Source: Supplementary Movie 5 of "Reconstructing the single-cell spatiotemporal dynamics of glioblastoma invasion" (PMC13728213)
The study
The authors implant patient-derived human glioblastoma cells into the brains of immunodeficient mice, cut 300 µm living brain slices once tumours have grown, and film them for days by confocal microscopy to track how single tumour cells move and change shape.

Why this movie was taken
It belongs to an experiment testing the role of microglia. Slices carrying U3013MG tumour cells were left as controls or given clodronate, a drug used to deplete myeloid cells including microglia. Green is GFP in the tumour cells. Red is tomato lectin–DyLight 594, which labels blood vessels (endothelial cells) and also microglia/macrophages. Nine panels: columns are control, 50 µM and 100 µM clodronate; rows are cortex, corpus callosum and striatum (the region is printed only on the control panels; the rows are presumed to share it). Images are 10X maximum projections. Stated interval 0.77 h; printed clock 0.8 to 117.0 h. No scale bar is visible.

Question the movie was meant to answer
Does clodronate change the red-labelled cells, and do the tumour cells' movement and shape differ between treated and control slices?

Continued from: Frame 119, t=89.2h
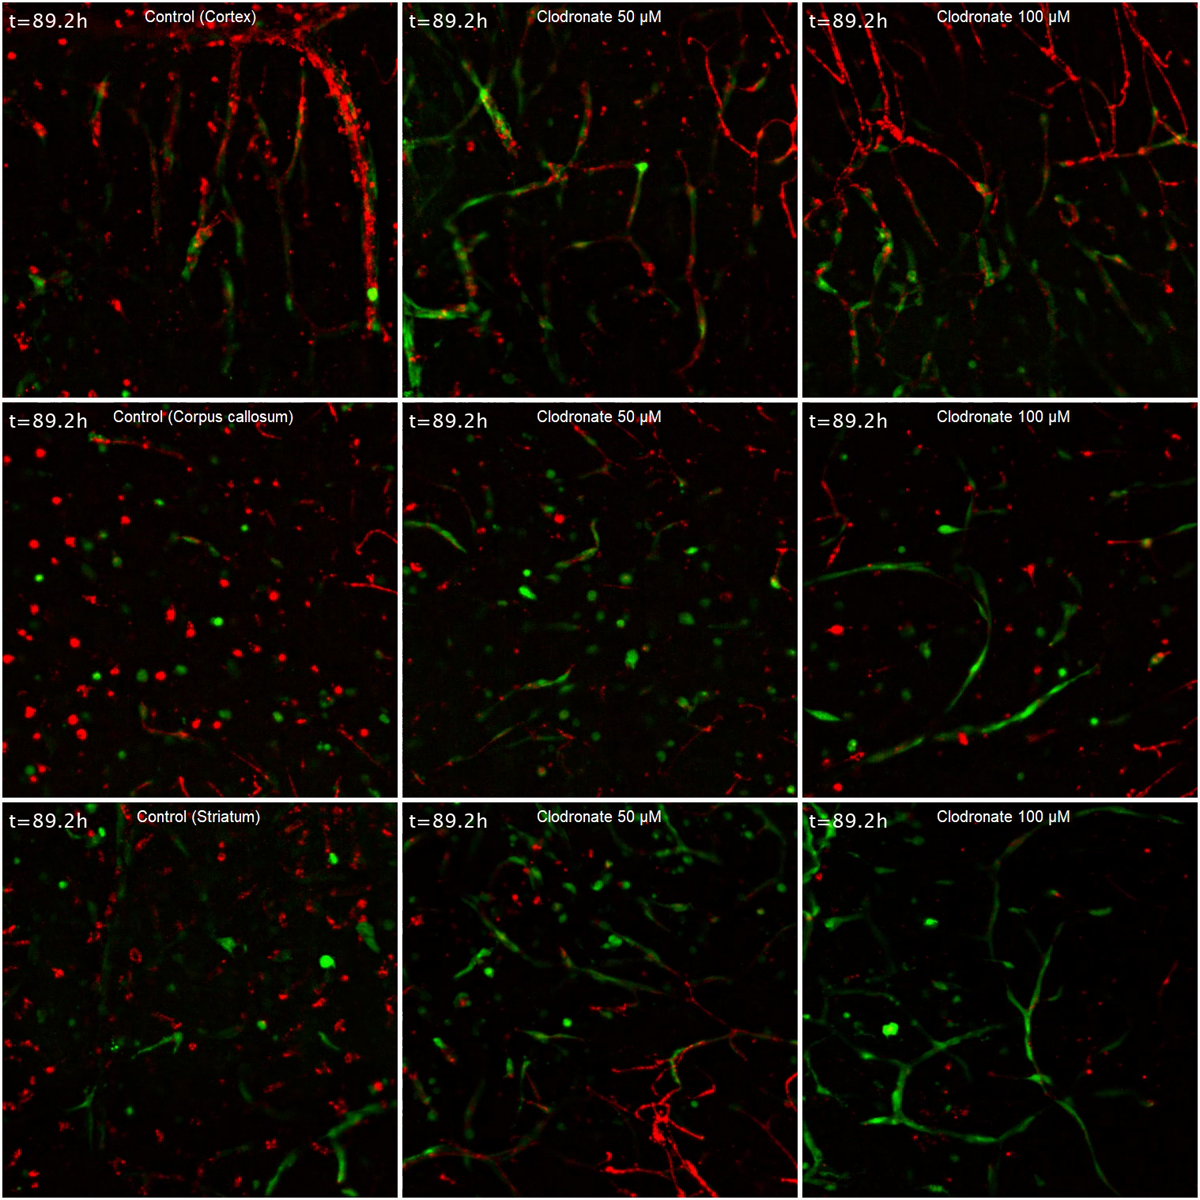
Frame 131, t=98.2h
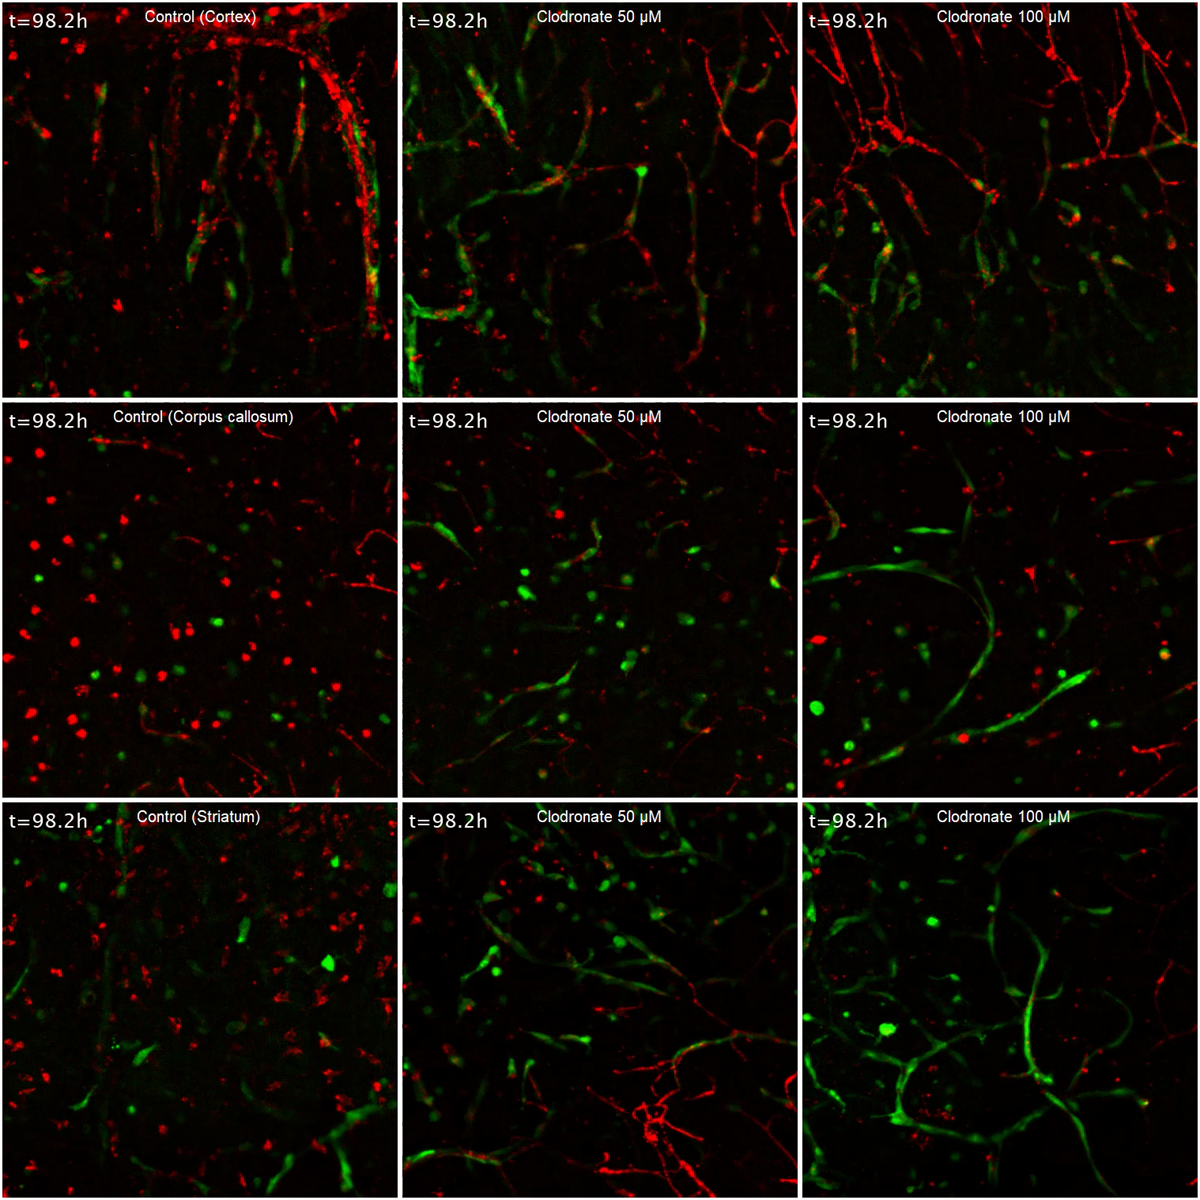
Tumour cells at 100 µM are still working along established tracks, so clodronate has not halted vessel-guided travel even after four days. In the callosum, GFP re-extends down the lower part of the curved vessel, nearly reaching the straight bundle by about 94 h, and a long-compact cell above the curve stretches into a spindle. Within the bundle, signal thins near one end and gathers at the other, consistent with cells gliding along it. In the striatum, a Y-shaped tumour-cell front loses one arm, while GFP concentrates nearer the vessel junction, probably as cells commit to one route. Fainter strands there emerge abruptly at 98.2 h, probably from a depth shift, so they are not evidence of new invasion.

Control callosum is going the other way: its GFP-positive area has fallen by more than 40% since about 23 h, with a further abrupt drop at the 98.2 h break, while lectin signal hardly changes. Tumour cells there may be dying, being cleared or leaving in depth. In control striatum, the less mobile branched neighbour becomes a short spindle, and the bright cell stays compact but turns angular.

The 100 µM callosal myeloid-like body is still until 97.5 h and still again after 98.2 h; its shift coincides with the depth change, so it does not show motility. Control-callosum bodies remain mostly stationary; depletion is still unproven.

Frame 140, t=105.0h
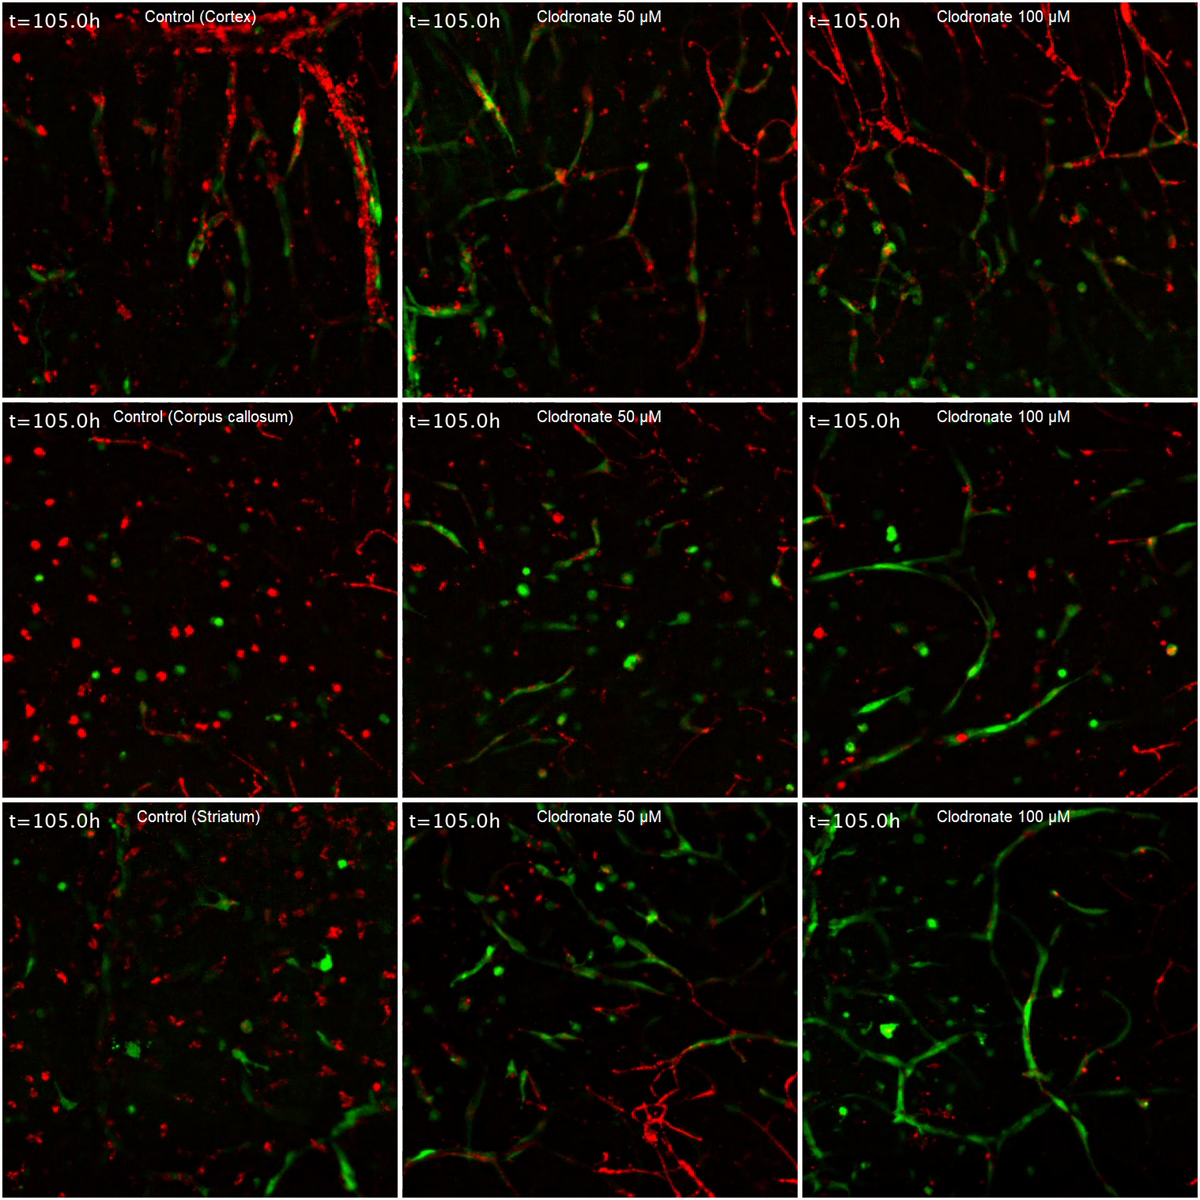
At 100 µM, callosal tumour cells are switching in both directions between rounded and migratory forms. A GFP-positive spindle above the curved vessel pulls in its ends and contracts into a two-lobed body by 99.0 h, rounds by about 101–103 h, then becomes two-lobed again by 103.5–105.0 h. Because it was lobed before it rounded, this looks more like contraction and shape fluctuation than mitosis and cytokinesis, and no separated daughters appear. A rounded cell near the vessel's lower end does the reverse: it becomes triangular by about 100.5–101.2 h, then resolves into a spindle by 102.8 h, probably by testing several protrusions and keeping one axis.

GFP shifts along the nearby bundle from one end toward the other, so guided traffic continues. In control striatum, the short spindle loosens into an irregular, branched form by 102–105 h and lectin-positive material overlaps it, perhaps a myeloid cell in contact. The far-travelling neighbour stretches into a long spindle by 103–104 h. Between them, a dim rounded GFP-positive cell contains lectin-positive granules from about 99 h, which could be engulfment or the cell's own lectin uptake.

Two irregular lectin-positive bodies at 100 µM become rounder but persist, so toxicity and a pause remain indistinguishable.

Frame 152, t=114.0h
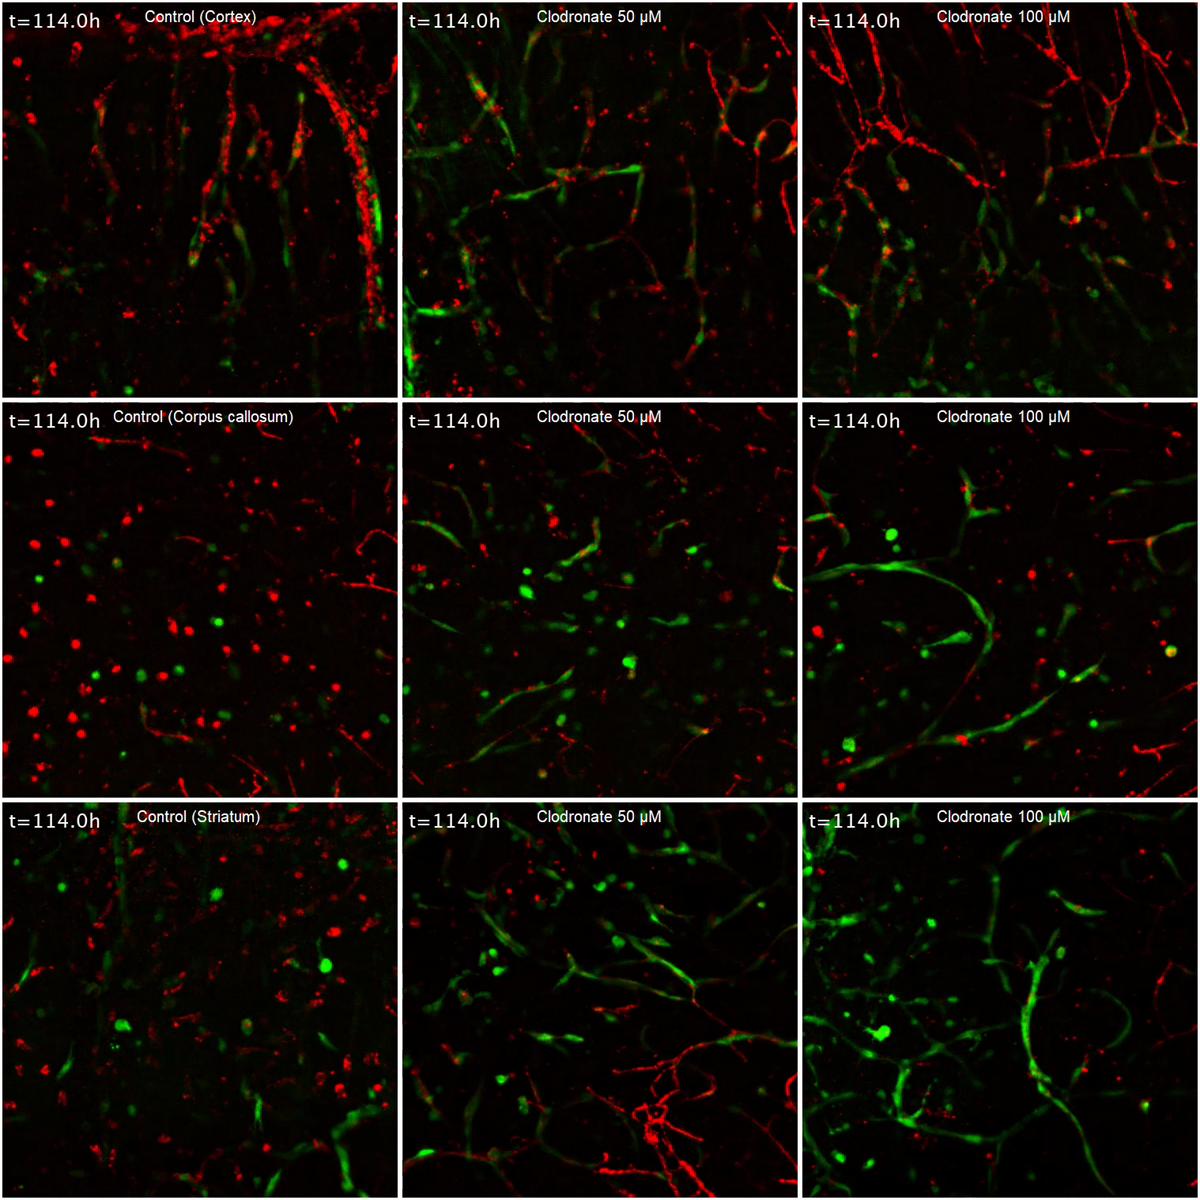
Tumour cells at 100 µM callosum are changing direction as well as shape, so vessel guidance sets their axis but not a fixed heading. GFP that had advanced down the curved vessel draws back toward its bend, leaving a bare lectin-positive lower segment by about 111 h, while the upper curve fills. The off-vessel spindle that formed at about 103 h visits this vessel and leaves it: it shortens near 108 h, glides obliquely with a leading process that touches the vessel at 111.0 h, spreads on the wall by 111.8 h, grows a new process pointing away by 112.5–113.2 h, and lies free as a tapered cell at 114.0 h. Probably its vessel-side adhesions let go and the opposite front took over, reversing its polarity within about 3 h.

In 50 µM cortex, the rounded cell at a vessel junction gives way to an elongated one as GFP fills the adjoining segment. In control striatum, the irregular branched cell draws itself back into a bright compact body by 109.5 h, so it had not died.

The two-lobed 100 µM callosal cell briefly extends a short process and is compact again, without separated daughters. Lectin-positive bodies persist in control and 100 µM callosum, without clear depletion.

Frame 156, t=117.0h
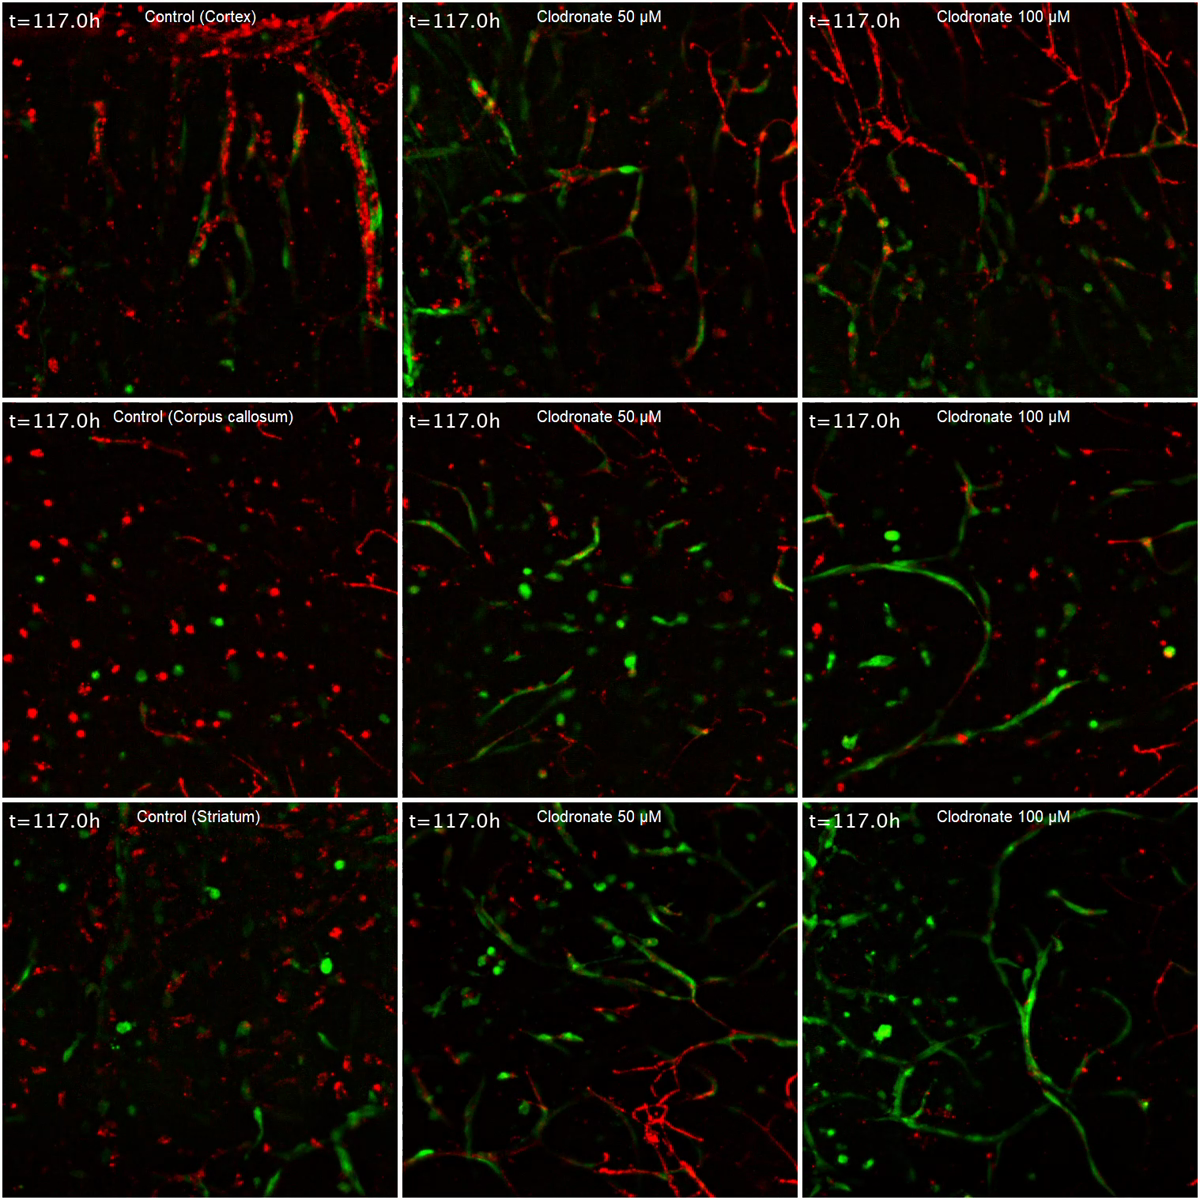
Tumour cells at 100 µM are still leaving vessels and choosing routes in the final hours. In the callosum, the tapered cell stretches farther from the curved vessel, slides across a small rounded GFP-positive cell that has sat there for hours, so the pair looks forked at 115.5 h, then separates and shortens beyond it by 116.2–117.0 h. The stationary cell it passed is itself drawn out by 116.2 h, perhaps pulled or stimulated by the contact. In the striatum, GFP bridges two vessel branches into a Y from 115.5 h, probably as cells enter the connecting segment, although a depth shift may contribute. In 50 µM cortex, a cell at a vessel bend becomes compact while GFP fills the segment around the corner.

Compact lectin-positive bodies in control callosum barely move. Treated tissue never comes to resemble control: larger bodies number about 40 in control callosum against 9 and 12 at 50 and 100 µM, and about 27 in control striatum against 5 and 1. That fits fewer myeloid cells with drug, but one slice per condition and an unspecific lectin cannot prove depletion. Tumour invasion continues regardless; whether it is subtly changed needs tracking across replicate slices.

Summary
Human glioblastoma cells invade these slices by switching between rounded, branched and spindle forms, and by using vessels as tracks. Adhesion to vessel basement membrane and actomyosin contraction probably drive this. At 0.8 h, many GFP-positive cells are rounded, and most cortical vessels carry few of them. By 36 h, spindles line vessels in all three cortical slices, and branching strands spread through the 100 µM striatum. Traffic there continues to 117 h in waves: one arm of a vessel fork is occupied until about 31 h, empty at 33–42 h and refilled from 43 h. In control striatum, one bright cell repeatedly reorients with little net movement (31–89 h), while a neighbour polarises and glides away (about 70–86 h). At 50 µM a callosal cell travels, turns sharply and travels on (61–88 h); at 100 µM one reaches a vessel, reverses polarity and leaves (108–117 h).

Lectin-positive, probably myeloid, bodies in control callosum regroup actively for the first day, round up and slow gradually; fewer than a tenth move clearly between frames by the end, against nearly half at the start. One at 100 µM moves and changes shape until about 48 h. No tumour-cell division was confirmed.

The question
The movie answers this partly. Treated slices hold fewer lectin-positive bodies from the first frames, and the gap does not close. Larger bodies rise from about 27 to 40 in control callosum, against 5 to 9 at 50 µM and 14 to 12 at 100 µM. In striatum they rise from about 12 to 27 in control, against 6 to 5 and 3 to 1. Another untreated U3013MG slice of this study (Supplementary Movie 6) also gains many such bodies among its tumour cells. This fits depletion before filming plus failed accumulation, but slice variation is not excluded, and no progressive loss is seen. Dose form matters too: in astrocyte cultures free clodronate needed 2 mg/ml for three days to remove microglia and liposomal 0.1 mg/ml (PMC3419615), whereas 100 µM is roughly 0.03 mg/ml; the form used here is not stated.

Invasion is not blocked at either dose. In cortex and striatum, GFP patterns turn over at broadly similar rates in control and treated slices. Callosum differs: control cells become rounded and immobile, and GFP-positive area falls by about two thirds from 23 to 117 h, partly in a step at 98.2 h, while both treated callosa keep spindles and strands. One slice per condition cannot attribute this to myeloid cells. Replicates, tracking and a myeloid-specific marker are needed.

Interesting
Vessels break up while still carrying tumour cells. The large control cortical vessel turns from a smooth tube at 0.8 h to a granular one by 58.5–117 h, with GFP alongside; the 100 µM cortical network stays more continuous. Tumour cells may disorganise vessels, as the authors report for U3013MG (Supplementary Movie 3), or endothelium may degenerate without flow; lectin internalisation could look similar. Confidence: high for the change, low for the cause. Test: CD31, collagen IV and cleaved caspase-3 staining.

Myeloid-like cells may differ by region. Control callosal bodies become round and static, while many striatal ones stay irregular at 117 h. This could reflect white-matter injury or local activation. Confidence: moderate for shape, low for cause. Test: Iba1/P2RY12 staining and viability dyes in replicate slices.

Vessels set an axis but not a heading. On the 100 µM callosal curve, GFP fills the lower segment near 97 h, but that segment is largely bare by 115 h. Cells may repolarise, or leave in depth. Confidence: moderate. Test: sparse labelling with three-dimensional tracking and a centrosome or Rac reporter.

